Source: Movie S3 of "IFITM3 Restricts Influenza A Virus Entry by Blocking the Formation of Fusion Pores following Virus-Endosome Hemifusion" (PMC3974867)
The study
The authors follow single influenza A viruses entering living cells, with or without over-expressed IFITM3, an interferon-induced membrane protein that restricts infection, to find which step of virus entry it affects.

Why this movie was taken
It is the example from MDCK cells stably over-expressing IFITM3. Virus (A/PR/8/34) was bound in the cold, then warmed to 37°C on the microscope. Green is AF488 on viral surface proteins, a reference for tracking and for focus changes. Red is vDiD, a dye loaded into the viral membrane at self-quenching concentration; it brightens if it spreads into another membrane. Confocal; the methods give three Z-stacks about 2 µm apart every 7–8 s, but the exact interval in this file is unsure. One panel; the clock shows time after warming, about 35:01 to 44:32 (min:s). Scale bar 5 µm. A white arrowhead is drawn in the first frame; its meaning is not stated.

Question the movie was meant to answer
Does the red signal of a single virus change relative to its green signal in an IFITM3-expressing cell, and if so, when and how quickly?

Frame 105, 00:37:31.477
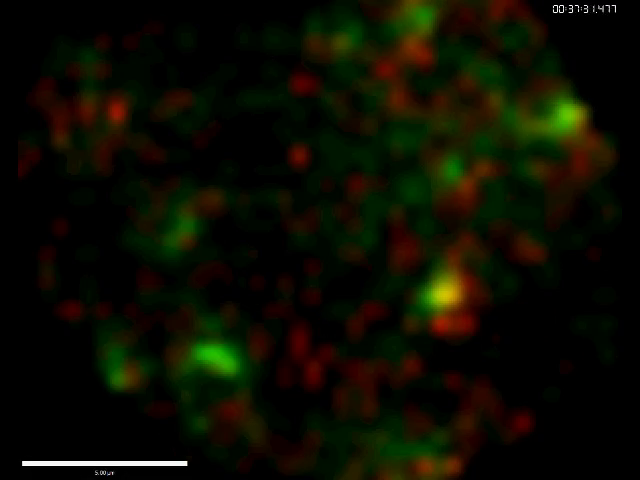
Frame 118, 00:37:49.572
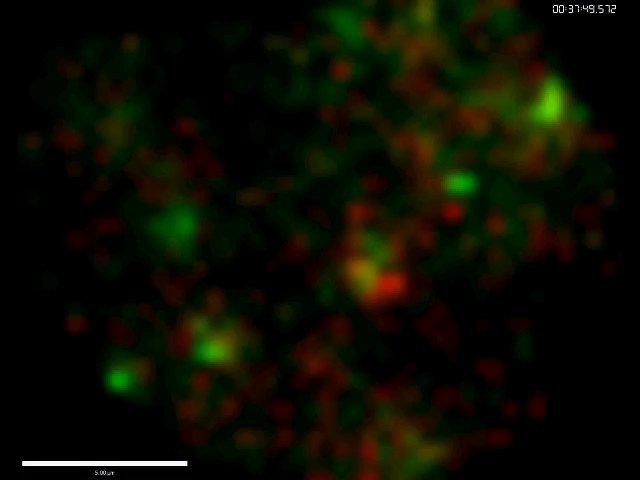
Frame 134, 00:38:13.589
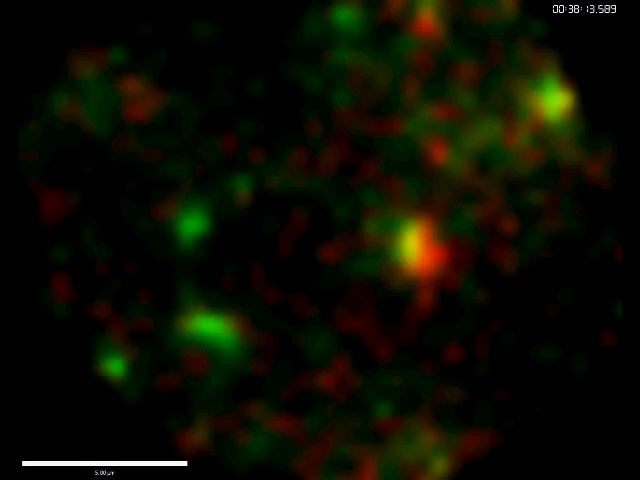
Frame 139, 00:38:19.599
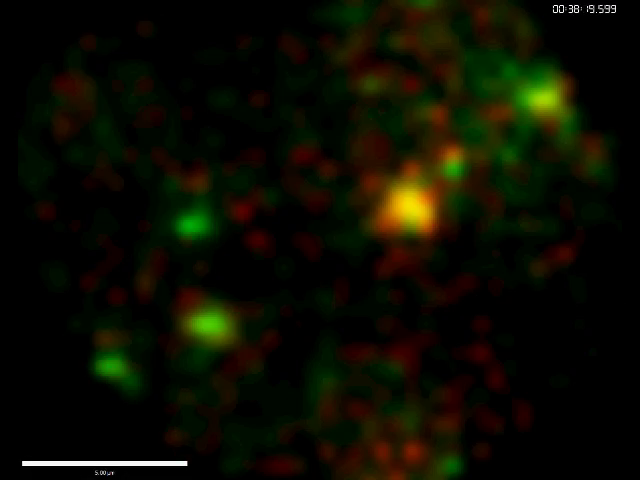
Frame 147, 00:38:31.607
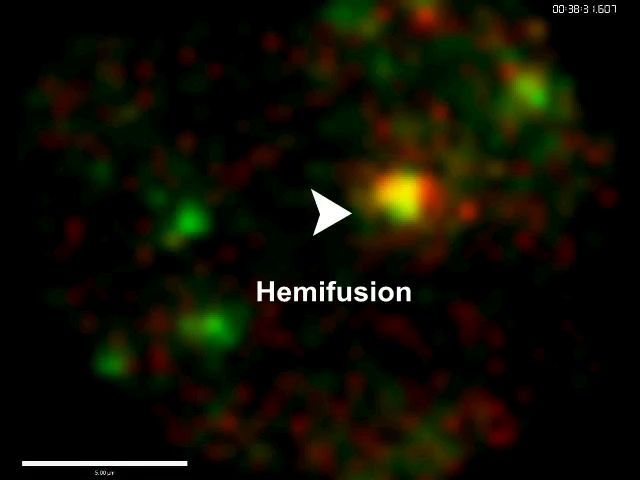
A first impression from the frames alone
VDiD rises in two steps about a minute apart. Frames and notes: vDiD roughly triples between the 37:13 and 37:19 images, stays near that level with fluctuations, then jumps again at 38:13-38:19, just before the authors' label. One virion freely spreading dye into one endosome should give a single rise followed by a plateau. Inference: two virions in a cluster may have hemifused in turn; one lipid-restricted stalk may have loosened later; or the endosome may have fused with another one and gained fresh membrane to dilute the dye. A stepwise release would matter for how IFITM3 alters membrane mixing. Caution: AF488 also rises at the second step, so focus accounts for part of it.

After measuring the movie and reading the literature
Virus dye's second jump: step not established
In one flu virus, membrane dye starts brightening about a minute before the movie's label and later brightens again, but the reference colour rises too, so a true second step is not established, and the paper already plots this trace.

What cannot be tested comes first: the raw Z-stacks are not available, so this particle's depth and unsaturated red brightness are unknown. Everything below concerns one particle in one movie.

The brightness pattern is partly as described. The movie holds 96 distinct images, six seconds apart. Red rises about four-fold between 37:13 and 37:19, fluctuates around 235 units, then climbs from about 38:13 to about 480. Dye therefore starts brightening about a minute before the "Hemifusion" label appears.

The first rise is not matched by green, so it is real relative to the reference. The second is accompanied by a 1.5-fold rise in green, and division by green leaves about 1.3-fold. Red saturation makes that an underestimate; fits to unsaturated pixels show the ratio climbing over about two minutes. One slow exponential rise is preferred to two steps in three of four versions of the ratio; the fourth slightly prefers two steps. Simulated steps of the observed size are recovered in 82-93% of runs, so the test has power. Against this reading, raw red in one aperture is fitted best by a jump followed by a ramp, and three steps also beat a single rise there.

Green could rise because the particle moved in depth, as the authors say of the green variation, or because a second labelled particle joined. Two neighbours do not brighten, so the stage did not shift. A small green spot about 2 µm away is mostly fainter after 38:19, and its intensity matches the particle's gain of about 58 units. No merger was seen. If it happened, green is no longer a fair focus reference. I put slow mixing plus movement at about 58% and a joining particle at about 25%.

Neither of two companion movies shows two jumps a minute apart. S1 rises slowly; S2 has two or three levels separated by about ten minutes.

The source paper already plots this event. Figure 2G shows the low red shoulder, the steep later rise, the rising green and an uneven ratio. Figure S8 shows a clearer double rise in a CHO cell, and Figure S3 shows multi-phase traces with and without IFITM3. The text offers restricted lipid flow or repeated fusion with internal vesicles. So stepped-looking traces are in print and are not particular to IFITM3 over-expression. The steps are not counted there, and their mechanism stays untested. What remains is a note on the label's timing.

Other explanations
(a) A second AF488-labelled particle joins, with or without its own hemifusion: about 25%, raised after the check. For: spot about 2 µm from the particle at 38:19 (intensity 50-70 in its clear images, peak up to 140), mostly fainter afterwards; the main particle gains about 58 in the same aperture, 116 to 174. Against: no continuous track to a merger; the spot also fades between images beforehand; similar brightness reappears at about 40:20-40:25. If true, AF488 is not a valid focus reference and the ratio test weakens. (b) Restricted stalk that later loosens, or repeated fusion with internal vesicles: about 10%; the source paper offers both for slow dequenching, no direct test here. (c) Endosome-endosome fusion giving fresh membrane: about 5%; no marker. (d) Display or focus artefact with no real red rise: about 2%; the first rise in ratio speaks against it. An IFITM3-specific cause has no support: CHO and vector cells show stepped traces in print.

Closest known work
Nearest: PMC3974867 (source, opened): same particle in Fig. 2G and a clearer double rise in a CHO cell in Fig. S8; nothing is left as new except noting that the label comes about a minute after onset. PMC6347298 (passages opened): same assay in fluorescent-IFITM3 cells, measures duration and extent; no step analysis seen in those passages. PMC13098200 (passages opened): electron microscopy of virus contacts with limiting membrane and internal vesicles; no dye kinetics. PMC2592694 (passages opened): dengue tracking with endosome merging; no two-step dequenching found. Other search hits were not opened.

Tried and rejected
Stage-wide focus drift: not supported, 0 of 2 neighbouring particles brighten in green. Overlay and repeated-frame artefacts: label-onset frame dropped, repeats collapsed to 96 images. Motion leaving the aperture: three radii tried, same general pattern. Second-spot merger: neither shown nor excluded. Flat plateau during the shoulder: slopes positive but not significant, p 0.07-0.30, so neither a pause nor a steady rise is proven there. Unsaturated Gaussian volumes are noisy and depend on the fitted halo. S1 tracking failed in its first images and after about frame 440; the fit was restricted to images 13-205, which ends before that failure.

